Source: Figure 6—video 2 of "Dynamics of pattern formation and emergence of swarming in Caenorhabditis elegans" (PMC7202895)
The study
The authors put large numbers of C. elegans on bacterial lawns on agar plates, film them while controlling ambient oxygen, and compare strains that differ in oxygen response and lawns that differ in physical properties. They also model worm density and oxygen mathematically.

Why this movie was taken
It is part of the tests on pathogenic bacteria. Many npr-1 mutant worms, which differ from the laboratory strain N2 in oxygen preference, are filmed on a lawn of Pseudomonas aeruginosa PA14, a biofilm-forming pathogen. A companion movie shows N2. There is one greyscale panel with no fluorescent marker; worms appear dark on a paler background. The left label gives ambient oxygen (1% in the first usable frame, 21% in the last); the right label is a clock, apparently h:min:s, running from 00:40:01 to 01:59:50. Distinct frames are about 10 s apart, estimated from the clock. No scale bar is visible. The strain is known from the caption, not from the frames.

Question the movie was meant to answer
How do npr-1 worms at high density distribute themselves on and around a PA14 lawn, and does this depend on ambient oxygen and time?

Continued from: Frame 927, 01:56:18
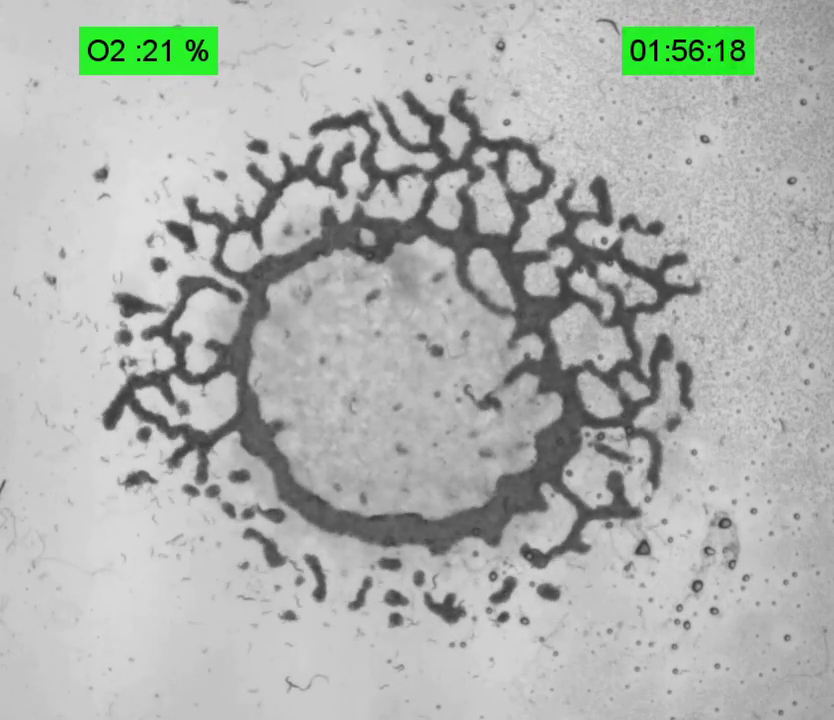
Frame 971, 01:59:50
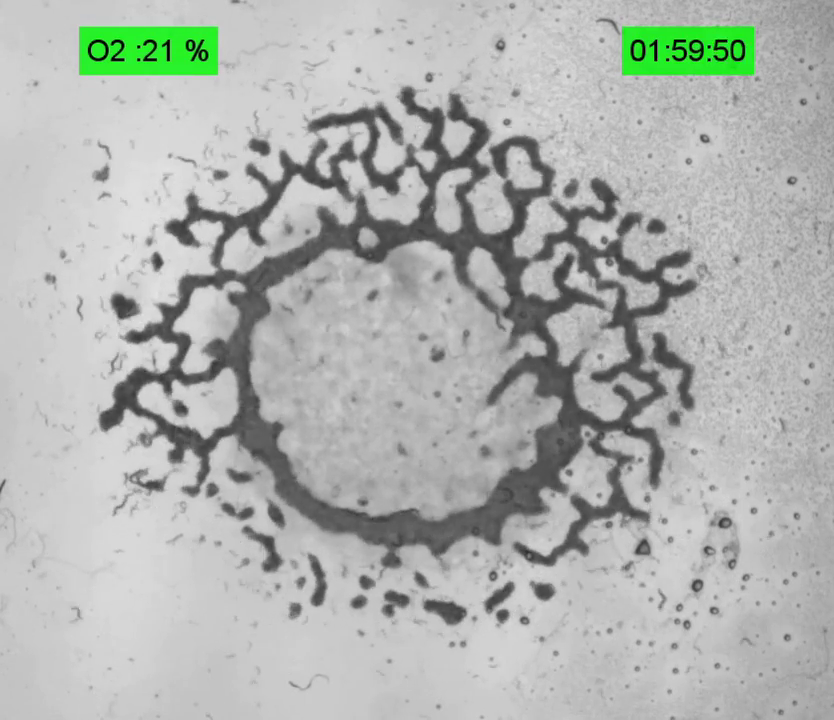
The npr-1 population ends the movie in a steady state at 21% oxygen: the border ring stays closed while worms keep rewiring its branches. Inside the disc, the loose worms beside the broken arm regroup with its stem, rebuilding a continuous curved arm by about 01:58:47. My last note's break was therefore reversible, probably because dispersed worms soon re-enter low-oxygen neighbours. On the left flank, a cord whose tip lay beside the ring links with the neighbouring cord by 01:58.

Elsewhere links fail: on the right, gaps open in cords bounding the large pore, and a lower-right branch separates from the ring. A left fringe clump frays into single worms again, supporting weak retention in small groups. More single worms seem visible beyond the upper-left net, but the aggregates do not shrink. About an hour at 21% thus gives border-centred aggregation without mass PA14 avoidance; the oxygen gradients behind it remain inferred.

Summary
The npr-1 worms and PA14 probably form a feedback system: bacteria and crowded worms consume oxygen, while worms sensing high oxygen (in other work, through URX and its partners) move until they reach low-oxygen groups and stay. At 1% oxygen (from 00:40:01) worms covered the lawn disc and a broad zone around it; until 00:59 they kept crawling, off-lawn clumps dissolved and worms shifted from the disc outward, as expected if they flee hypoxia. The switch to 21% fell between 00:59:02 and 00:59:20, and worms clumped by 01:00:10, 50–70 s later. A corded net formed by 01:01:43, and evenly spaced clumps in the disc by about 01:03:46. These coarsened. From about 01:03 worms also gathered on the disc's border, where a smooth band, probably the lawn's thick rim, had been visible from the start; the gathering sharpened into a ring from about 01:09, closed by about 01:40 and stopped thickening by about 01:43. It then persisted to 01:59:50 while outer cords broke and relinked and central clumps dwindled. PA14 toxicity produced no visible mass departure. Local oxygen was never measured, so the mechanism remains inferred.

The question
The movie answers partly. Distribution changes clearly with ambient oxygen: npr-1 worms spread over and beyond the lawn at 1% (00:40:01–00:59:02), but aggregate within about a minute at 21% (01:00:10, 01:01:43). It also changes with time at constant 21%: net and spots (01:01:43–01:06:07), partial border ring (01:20:24), closed ring with branched net (01:43:07, 01:59:50). One plate with one upward switch cannot exclude a contribution from elapsed time. In the companion movie, N2 on PA14 at 21% stay much more scattered, with short strings and only a partial border cord by about 04:34, so rapid netting looks npr-1-dependent, although density and lawn shape differ. In another movie of the study, npr-1 worms on a round lawn net across the whole lawn without a border ring, so the ring may reflect PA14's rim. Absence of departure is weak evidence: in other work N2 starts leaving PA14 lawns after about 4 h, while a low-activity npr-1 strain stays beyond 12 h (PMC5386862).

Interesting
1. Crowded worms form nets, sparse worms form spots (01:01:43–01:06:07), and both coarsen; the spots' spacing widens by about 1.4 times by 01:13:31 yet stays even. This suggests a density-dependent instability resembling phase separation. The pattern is clear; the mechanism is moderately likely, since modelling elsewhere suggests worms alone deplete oxygen only slightly and that attraction to neighbours contributes (PMC6522220). Test: vary worm number, measure spacing and growth rate, and compare with gcy-35; npr-1 worms, which should sense high oxygen poorly.

2. Worms start collecting on the disc border 2–3 min after the outer net appears and need about 37 min to close the ring, yet the border wins (01:20:24, 01:43:07). A thick, respiring bacterial rim may retain worms while biofilm slows their arrival. I am fairly sure of the delay, unsure of its cause. Test: map oxygen and bacterial thickness; use respiration-deficient bacteria or biofilm mutants.

3. The ring widens by about 30% from 01:20:24 to 01:43:07 and then stops. After about 01:27 the outer net keeps nearly the same area while its branches grow over a quarter longer and about a fifth thinner, and clumps inside the disc shrink; so the net is stretched rather than drained, and the ring was probably fed largely from within. Retention may balance escape at a width set by oxygen diffusion, or worms may be exhausting food outside. This is tentative. Test: track fluorescent worms through cords, image labelled PA14, and repeat at intermediate oxygen.

